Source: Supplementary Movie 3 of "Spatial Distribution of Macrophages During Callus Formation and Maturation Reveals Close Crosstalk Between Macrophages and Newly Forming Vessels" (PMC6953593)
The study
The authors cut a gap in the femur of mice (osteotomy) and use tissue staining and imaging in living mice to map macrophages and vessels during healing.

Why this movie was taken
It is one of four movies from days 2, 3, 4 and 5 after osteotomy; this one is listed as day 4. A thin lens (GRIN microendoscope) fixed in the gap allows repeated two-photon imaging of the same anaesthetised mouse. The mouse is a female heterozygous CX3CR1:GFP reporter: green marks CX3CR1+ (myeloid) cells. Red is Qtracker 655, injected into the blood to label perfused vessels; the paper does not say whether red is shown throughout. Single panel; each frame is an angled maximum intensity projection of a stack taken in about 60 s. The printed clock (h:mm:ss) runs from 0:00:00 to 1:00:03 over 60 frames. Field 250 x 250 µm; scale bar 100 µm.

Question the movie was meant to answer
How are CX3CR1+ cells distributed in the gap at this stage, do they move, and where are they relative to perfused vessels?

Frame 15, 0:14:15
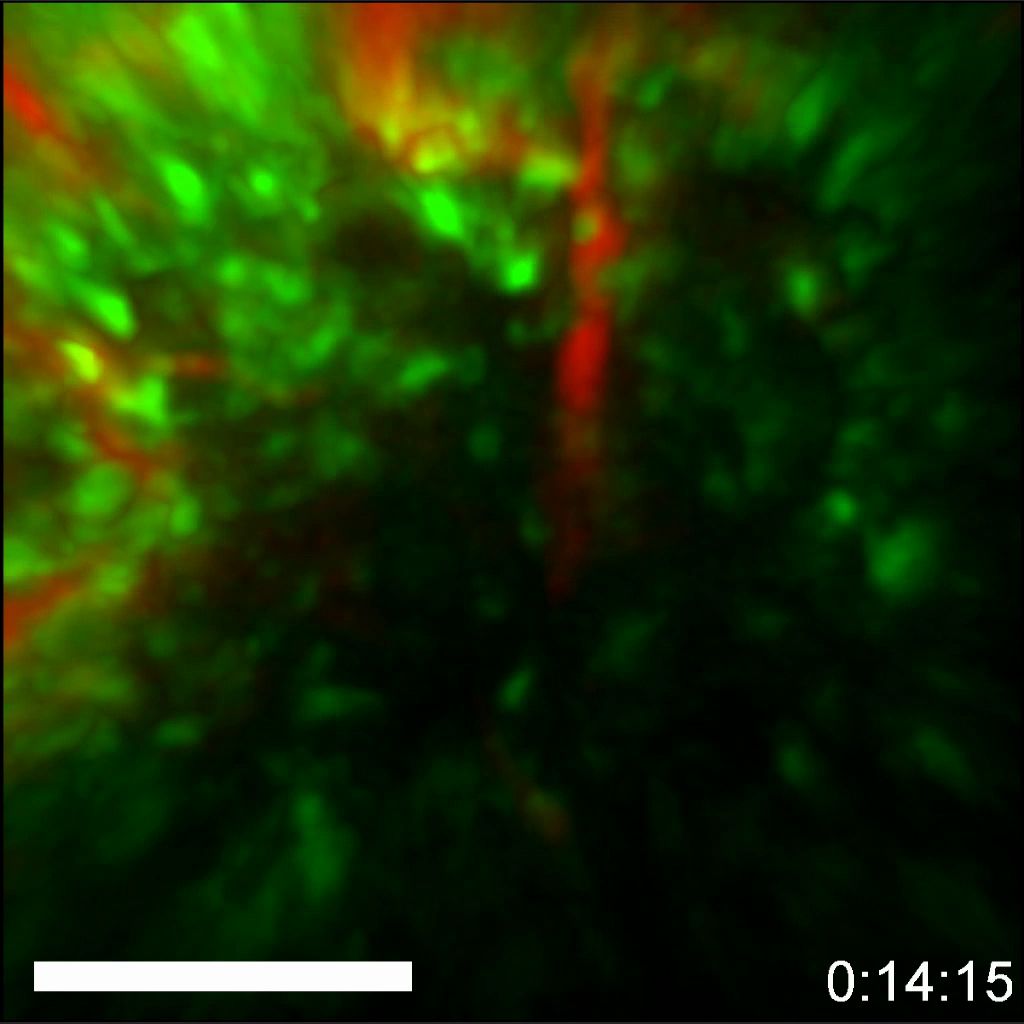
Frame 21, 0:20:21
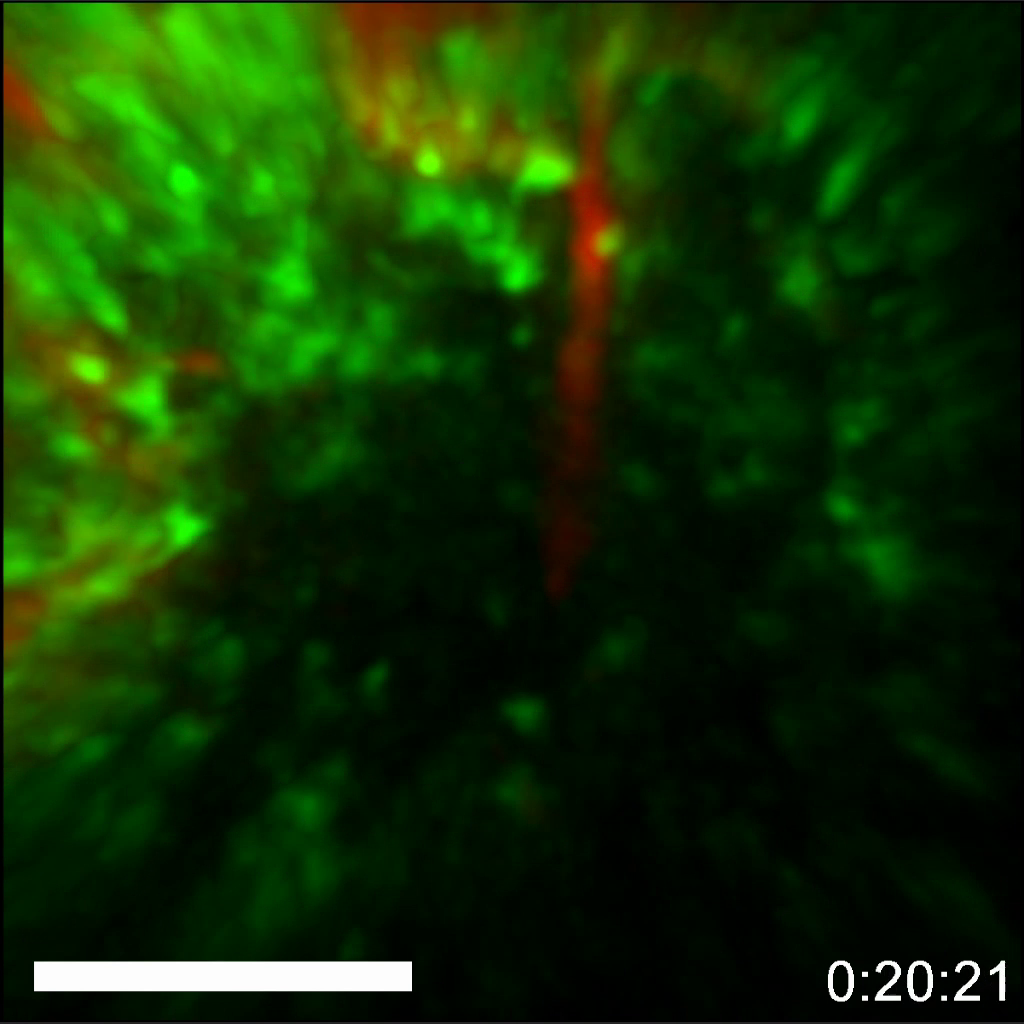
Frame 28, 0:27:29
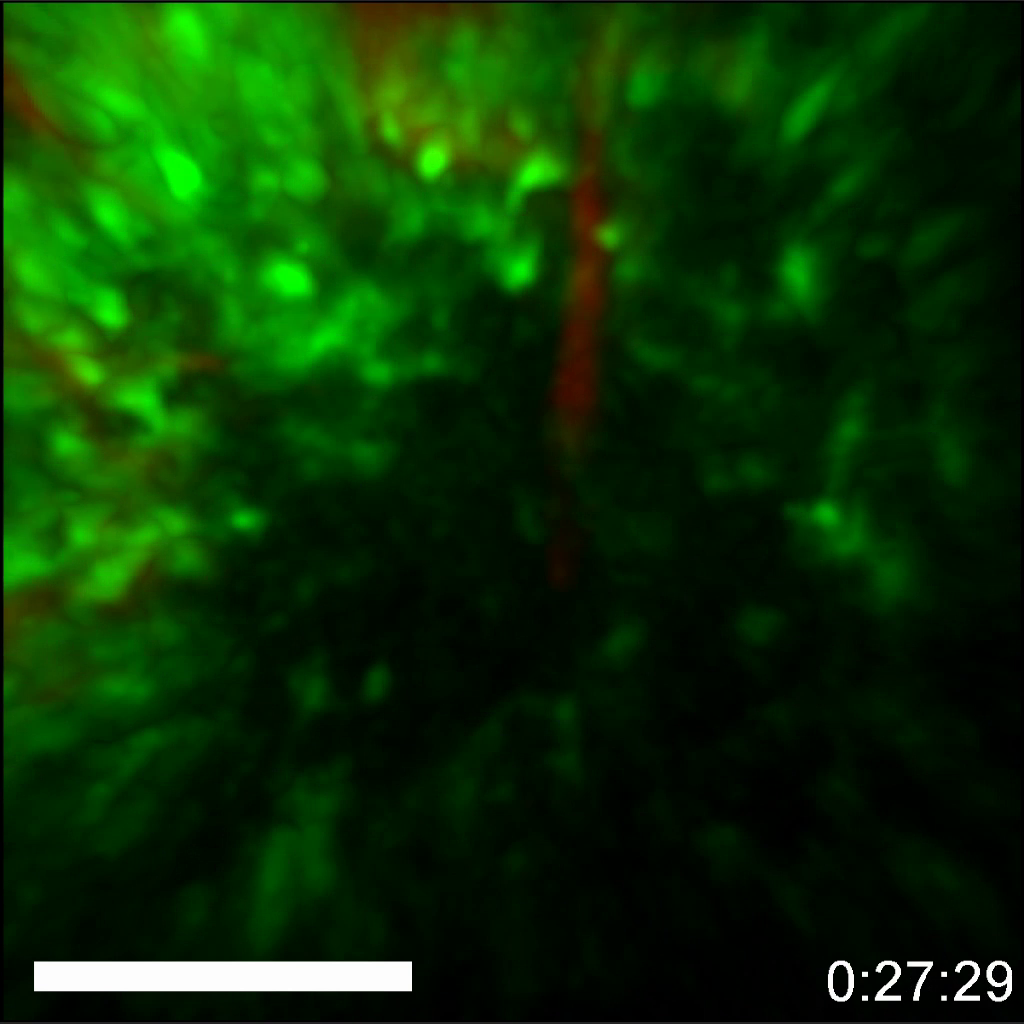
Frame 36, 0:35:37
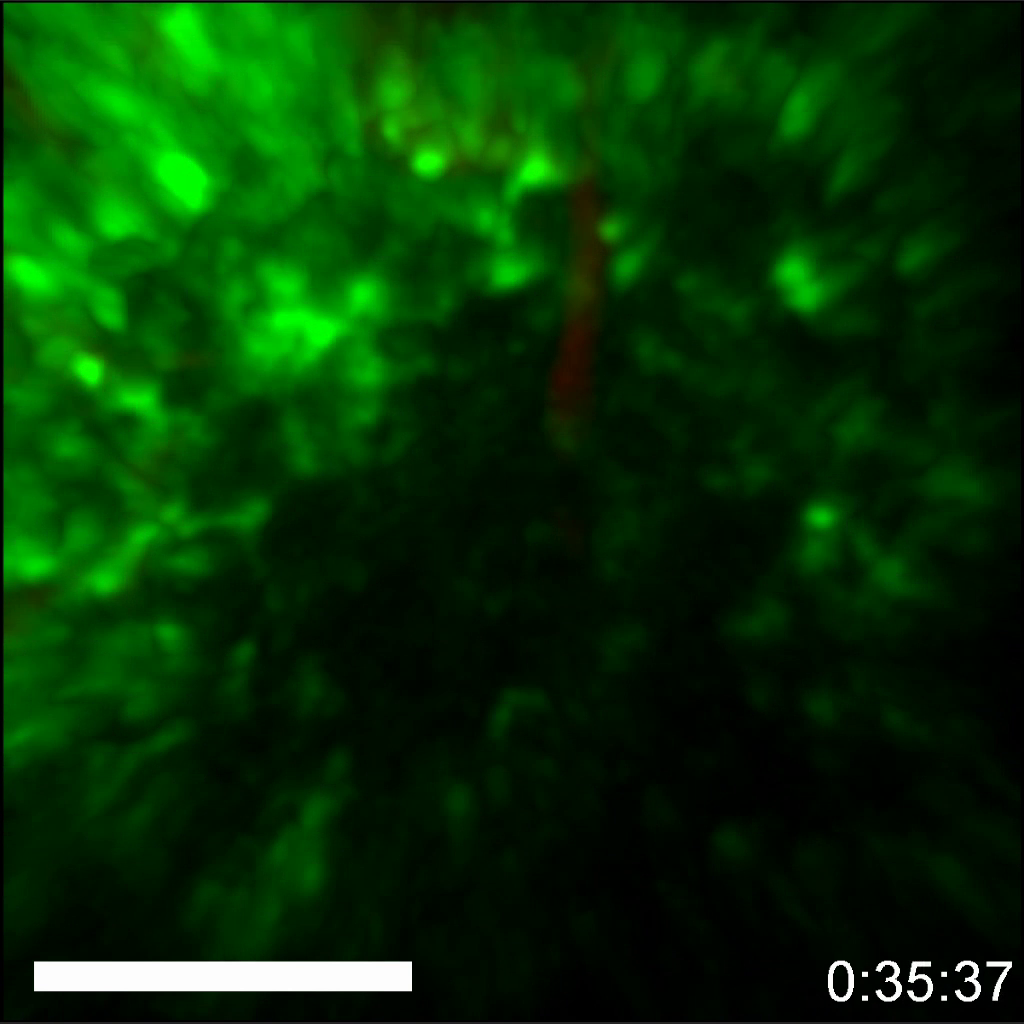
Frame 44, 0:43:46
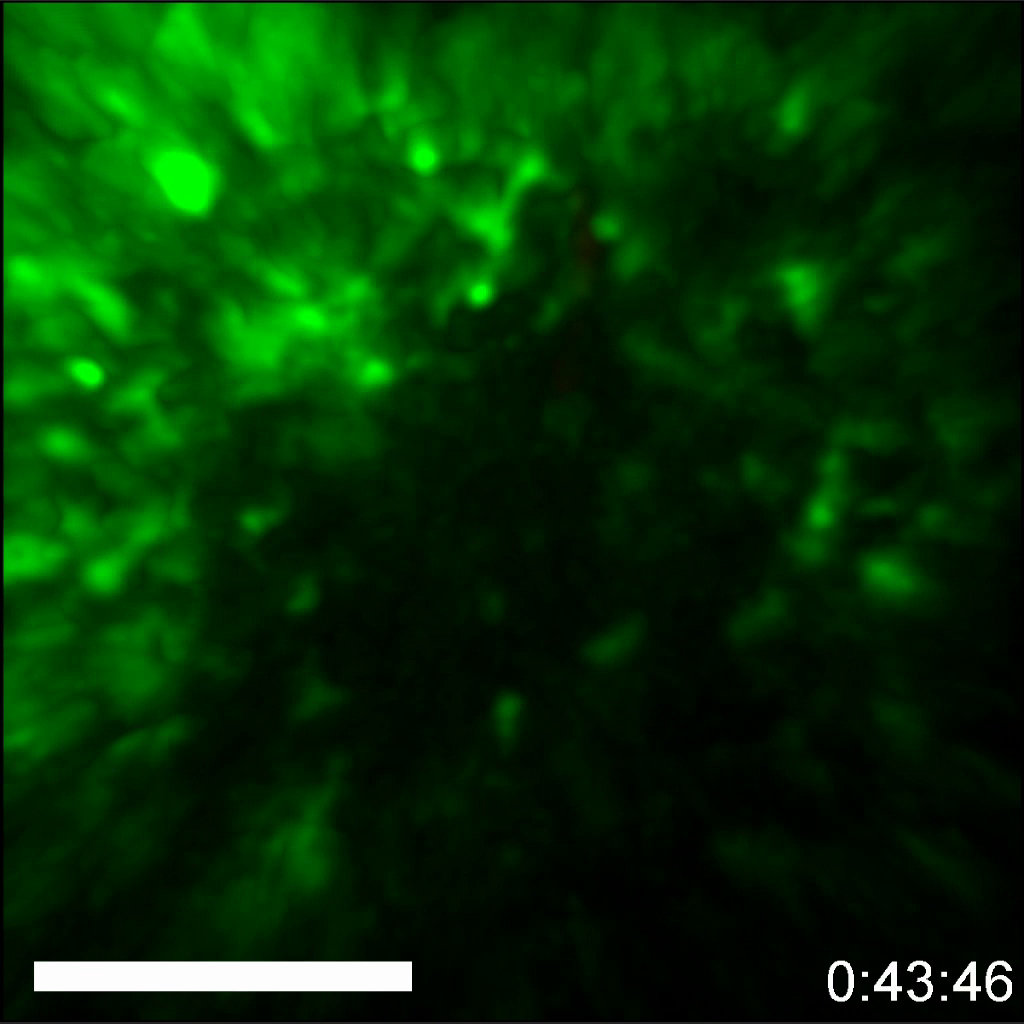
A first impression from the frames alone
A lone CX3CR1+ cell keeps occupying the gap between two aligned vessel ends. Seen: after the distant Qtracker segment appears, a small GFP body lies between it and the narrow vessel's end. It fades around frames 24-27, but GFP returns within roughly 10-15 µm in frames 29-31 and 38-49, while most of the centre stays nearly empty. Known: in other tissues, macrophages sit at junctions of meeting endothelial tip cells and help them fuse. Inference: this cell could be at a site of vessel joining, or on an intact vessel whose middle lies outside the imaged depth. The intermittent signal could also come from several cells.

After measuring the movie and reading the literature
Cells pausing near a fading vessel piece
In one movie of a healing mouse bone, at least two immune cells move through or pause in one nearly empty spot close to a short dyed vessel piece, but the dye does not show that the spot lies between two vessel ends about to join.

What cannot be tested comes first. The movie is an angled projection of a stack about 80-115 µm deep with no endothelial label, so contact, depth and a true gap between vessel ends are out of reach. This is one site in one mouse; none of the three other movies has a comparable pair of ends.

What is there. On day 4 the centre of the imaged bone gap holds few GFP cells. From about frame 13 a body sits near a short, dim Qtracker segment, and a peak lies within 12 µm of that spot in 92% of frames 14-49, against 8% at a typical sparse position. About 5% of sparse positions do as well, and this site was picked after looking.

It is not one faithful cell. The first body comes from beside the narrow vessel's tip, jitters, then is further left by frame 27. A second compact body is present with it in six frames (21-25 and 27), and a body then parks about 11 µm to the right in frames 29-33. In 33-35 only a faint arch is left. A compact body is back from 37 to 50; whether it is the first cell cannot be decided.

Is it between two vessel ends? The red channel makes this doubtful. The distal segment is present from frame 1, and early on it extends towards a red cloud at upper left. It peaks before the narrow tip does, though projected, fading dye makes that weak. The axes differ by 37°. The body is on the line joining the ends in frames 15-21, but this counts for little: the segment's upper end had faded, and at frame 9 the site was 15.6 µm off the line. All red is lost later, as on day 5, so missing red does not mean missing vessel.

Is pausing special? Five of nine dwell sites here, and 23 of 24 on day 3, are more than 10 µm from red; four of nine are within 10 µm, against 38% of sparse positions. That shows no clear preference, with little power. The site itself is 3 µm from red in projection, so a cell resting on a vessel remains possible.

Conclusion. Best read as ordinary motile and sessile CX3CR1+ cells near vessels (about 77%), or cells on an intact, partly unseen vessel (about 18%). The paper already describes such cells for this movie and shows only its first frame. Macrophages between vessel tips are known from wounds and at tip-cell contacts in the retina. Joining here is about 3%. Raw stacks with an endothelial reporter would decide it.

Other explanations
1. Intact vessel or branch whose middle is unlabelled or out of depth, with cells resting on it (about 18%, compatible with best). For: red fades generally; the segment was longer early; a small red spot at x592,y688 in about frames 7-22 shows some perfusion near the gap, though off the line. Against: red at the two gap points sampled is 0 throughout.
2. CX3CR1+ cell at a real site of vessel joining (about 3%). For: A's path from one red end towards the other, 0.57-0.69 of the way along the apparent gap in frames 15-24; precedents. Against: 1 site only, at least 2 cells, 37° mismatch, earlier extension towards the upper-left cloud, no bridge seen, ends invisible in the second occupancy.
3. Cells drawn to a segment losing flow or regressing (about 2%). For: its upper end fades in frames 9-17 as A arrives. Against: dimming begins before A, and all vessels fade.
4. Pure noise, compression or lateral drift (<1%).

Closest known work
Nearest opened: PMC6028026 (passages): in zebrafish wounds macrophages first lie in the gap between two damaged vessel tips, then hug the vessel through anastomosis; in mouse wounds they sit at sprout tips. Same idea, but with endothelial label, several animals and ablation; different tissue.
PMC3018482 (passages): microglia lie where tip cells touch in fixed mouse retina, yet stimulate sprouting in aortic rings without contact.
PMC5493593 (passages): zebrafish macrophages support ruptured vessels until they reconnect; cites Fantin 2010.
PMC2938310 (Fantin 2010): tried, not available; known only through checks.
PMC6953593 (source): same movie, motile and sessile cells near vessels, no joining claim.
PMC5735140 (passages): same lens method; axial resolution 7-8 µm; some Qdots leave sinusoids.
Left as new: only the details of one spot in one movie.

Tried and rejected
Cannot be run: true depth of body and ends, endothelial continuity across the gap, cell identity through frames 28-36. Not attempted: day 4 to day 5 registration (day 5 red fills the field, no shared landmark seen).
Rejected: one continuous track for frames 14-50 (two compact bodies together in 6 frames, no peak in 33-35). Lateral drift as cause of the coming and going. Unusual dwell as proof of a special site (top 5% after selection; dwell sites show no clear enrichment near red, 4 of 9 against 38% of sparse positions). Narrow vessel as feeder of the distal segment: not supported by peak order, but not excluded.
Corrected from my first draft: body B is about 11 µm beside the spot, not in it; drift near the site is less tightly bounded than in the upper field.

